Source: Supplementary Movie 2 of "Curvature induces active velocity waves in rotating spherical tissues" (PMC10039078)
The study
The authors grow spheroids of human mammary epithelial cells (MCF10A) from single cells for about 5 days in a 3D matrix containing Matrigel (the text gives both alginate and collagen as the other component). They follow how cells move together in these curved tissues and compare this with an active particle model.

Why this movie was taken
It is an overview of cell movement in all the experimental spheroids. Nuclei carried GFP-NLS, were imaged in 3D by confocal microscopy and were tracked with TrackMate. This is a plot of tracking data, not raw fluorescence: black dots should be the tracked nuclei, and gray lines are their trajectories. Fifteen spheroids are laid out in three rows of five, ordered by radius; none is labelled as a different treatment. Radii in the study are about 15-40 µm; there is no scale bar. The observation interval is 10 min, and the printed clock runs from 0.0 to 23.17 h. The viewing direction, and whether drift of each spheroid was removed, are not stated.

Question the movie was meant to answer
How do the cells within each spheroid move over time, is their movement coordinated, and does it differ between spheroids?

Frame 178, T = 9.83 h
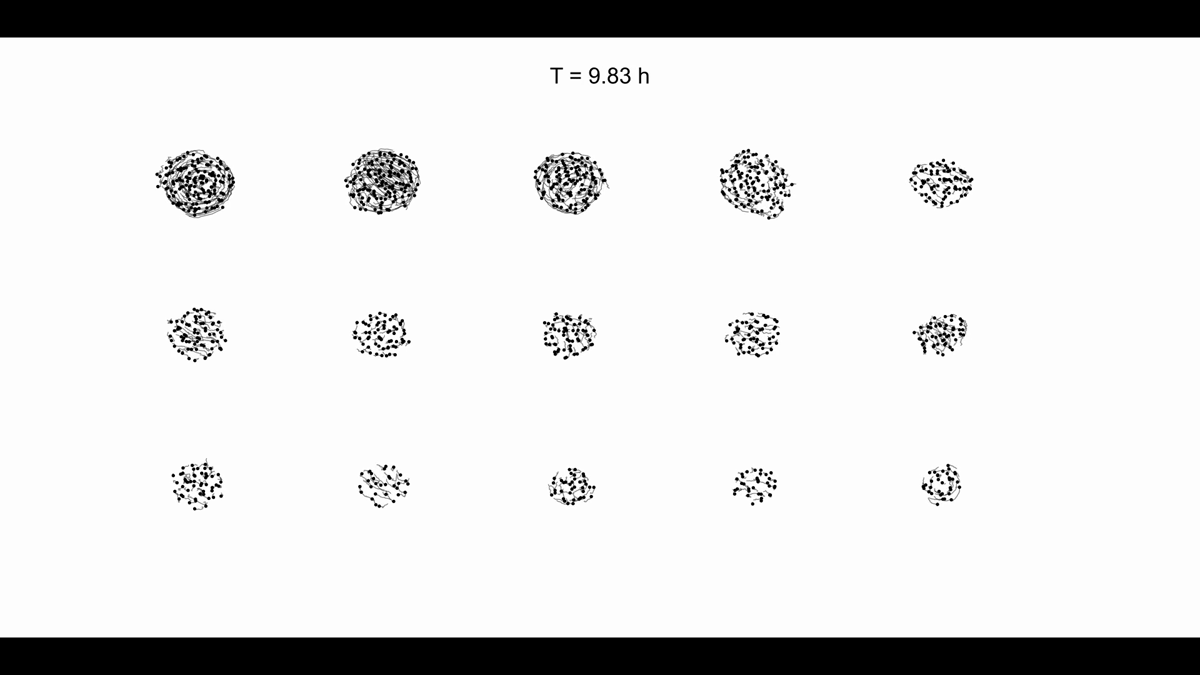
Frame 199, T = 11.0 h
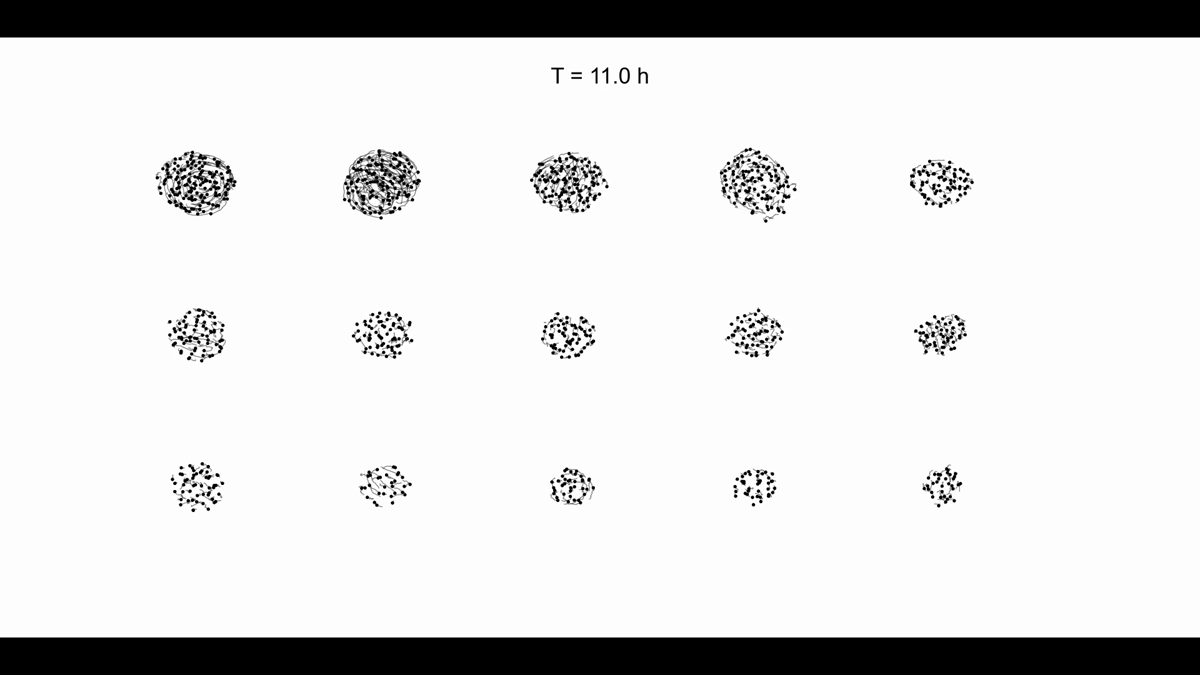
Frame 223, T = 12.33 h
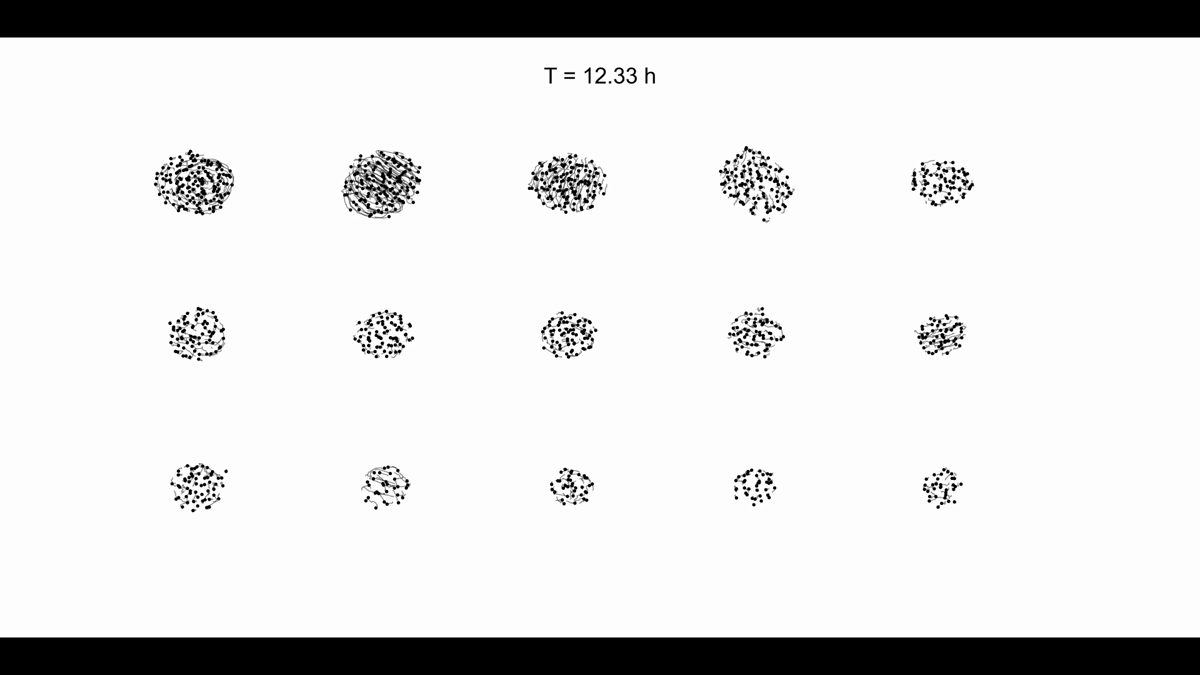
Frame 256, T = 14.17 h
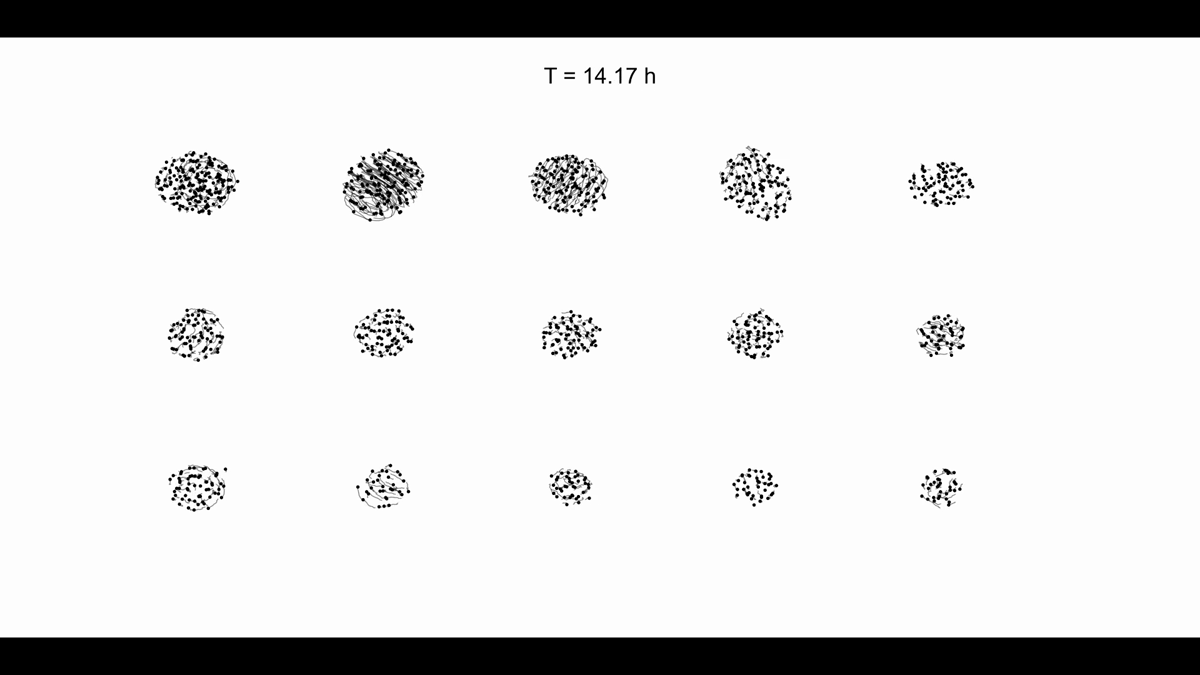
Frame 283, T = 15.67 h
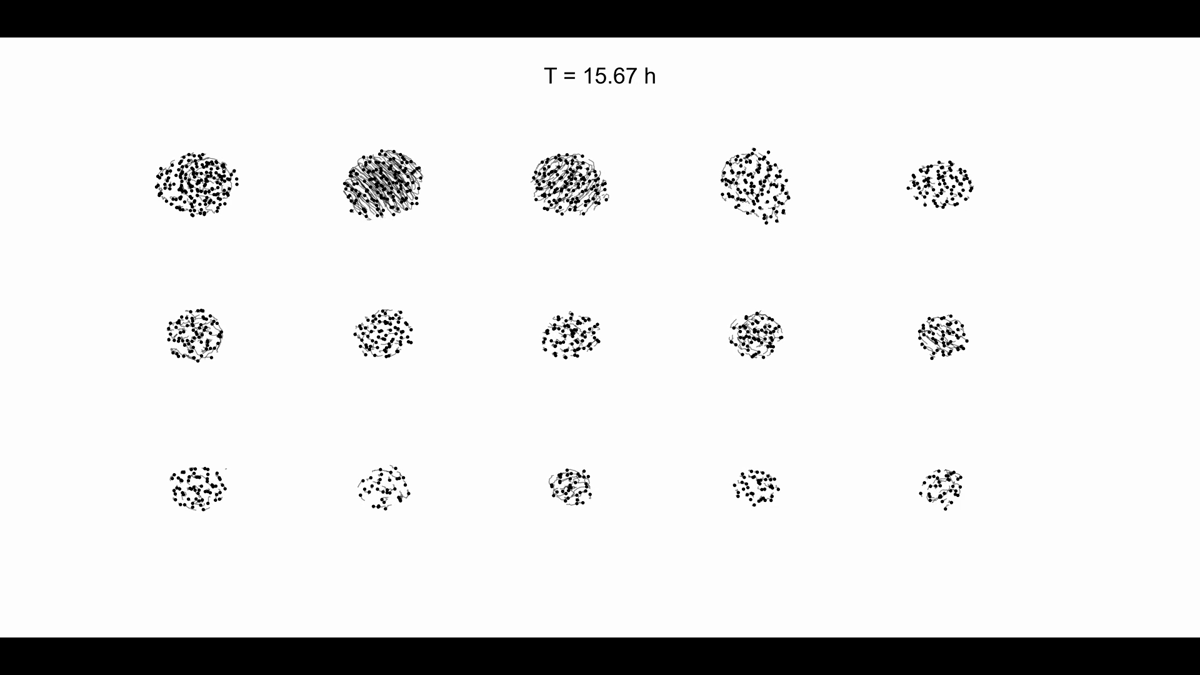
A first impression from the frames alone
A long-lived rotation fails one flank first, leaving moving and nearly still regions in one closed tissue. Seen: after about ten hours of counter-clockwise rings, one flank slows first. Arcs survive on the other flank from about 12.3 to 15 h, while the outline widens and flattens. No long crossing paths replace the rings, so tilt of the axis alone is a poor explanation. Inference: neighbours must shear past one another at a boundary between a coordinated domain and a stalled one, so this is not rigid rotation slowing uniformly. The stall could spread through local crowding, a stiff or strongly adhesive matrix contact, or a dividing cluster. Whether flattening precedes or follows the stall is unresolved.

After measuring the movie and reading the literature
One side of a rotating cell ball stops first
In one ball of breast epithelial cells that stops spinning, the left side slows about an hour before the right, most likely because the rotation was already lopsided in the way the source paper calls a velocity wave.

The largest spheroid does stop unevenly. I located and linked the nuclei without using the drawn trails. Rotation peaks near 7 h at about 2.1 px per 10 minutes and is gone by 17 h. The left half falls below 1 px at 10.2 h and the right at 11.2 h, a lag of 1.0 h (0.5-1.3). At 13 h the right half still moves at 1.09+/-0.08 px and the left at 0.07+/-0.07. A displacement histogram without linking agrees at 12.5 h. The flattening is real but small, and it starts after the slowing.

The reader's explanation is only partly supported. Regions do move at different speeds, and neither uniform slowing nor axis tilt alone can do that: rigid rotation about the centre gives equal limb speed all round, and central nuclei do not pick up the missing speed. But a newly stalled domain is not needed. The tissue was already lopsided by about 0.6 px at 6-10 h, through full rotation. When the mean sinks to that value, the slow side is at zero.

Such lopsidedness is the source paper's main result. It reports that one side of a spheroid rotates faster than the other, and draws it in Figs 2 and 3. The relative size near the peak, 0.28-0.31, is of the published order. The fast side advanced 137 degrees from 6 to 14 h while the tissue turned 112.

Several measurements go against this reading. The fast side hardly moved from 7 to 11 h, although the tissue turned about 72 degrees, which would suit a fixed matrix contact. The asymmetry vanished at 11.5 h (0.09 px, null 0.19) and then returned. A step fits better than a sinusoid, though also before the stall. My re-run of the published model did not reproduce its wave and showed no one-sided stop in its one decay. I therefore put the wave explanation at about 60%.

Across 15 spheroids a strict one-sided stall occurs in 5 of 17 in-plane decays, four of them in single windows, and in none of the shuffled controls. The focal spheroid misses the rule's cut-off. Uneven stopping is thus occasional, not general.

Seen: the uneven slowing. Inferred: that it is the wave. Untested: crowding, adhesion and the cause of the arrest. The paper plots wave and order for every spheroid (Fig. S2d) without, in what I read, discussing one-sided stopping. The 3D tracks could settle it: wave amplitude and laboratory-frame phase against angular speed during each decay.

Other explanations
Local pinning by matrix contact or a stiff patch (about 20%): for, fast phase nearly fixed in the laboratory frame at 7-11 h; against, it then moves on, and when rotation reverses at 19-21 h the asymmetry has other phases. No matrix signal, so untested.

Random one-sided breakdown of order not tied to the wave (about 10%): for, the gap at 11.5 h and return by 13 h; against, same fast side before and after within about 60 degrees.

Local crowding or division (about 5%): for, projected dots on the left rise from 15 to 19 per frame between 9 and 12.5 h; against, left was already slower at 7-9 h. The SI finds proliferation unimportant overall.

Tilt of a rigid axis alone (under 5%): limb tangential velocity would be equal all round (geometry); central dots spread at most 1.32 px per step, about 1.18 at 12-14 h, not the roughly 2 px expected if lost speed had gone into tilt.

Missing tracks: dots were linked without trails. Movers carry a trail in 79-100% of cases in every sector at 10-12.5 h. At 12.5-15.8 h only 4% of left chains are movers and 40% of those have a trail, so some track breakage on the left is possible, but dot displacement itself is low.

Drift: mean displacement at most 0.34 px in the windows from 9 to 15 h, 0.23 at 13 h, against a 1.0 px difference. Uniform slowing: rejected.

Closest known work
PMC10039078 (source, opened): same data; a fast and a slow side in one rotating spheroid. Left over: what happens to that difference while rotation stops; the paper plots this but I found no discussion of it.
PMC4686989 (opened by keyword): 2D model of confined epithelial rotation; synchronous division reverses rotation, and imposed slow and fast cell populations coexist. Differs: flat, no spheroid, no stopping from one side.
Seven searches returned nothing nearer; titles and abstracts of open papers only.

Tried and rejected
First dot detector missed most nuclei, replaced. Uniform slowing, tilt alone and drift rejected. No ordered stall front found. Flattening as the trigger: vertical spread falls from about 8.7-9.3 h and horizontal spread grows from about 12 h, after speed starts to fall at 7.3-8 h. Steady asymmetry throughout the decay, claimed in my first draft, is withdrawn because of the gap at 11.5 h. The strict stall rule did not catch the focal spheroid. Model re-run not used as evidence.

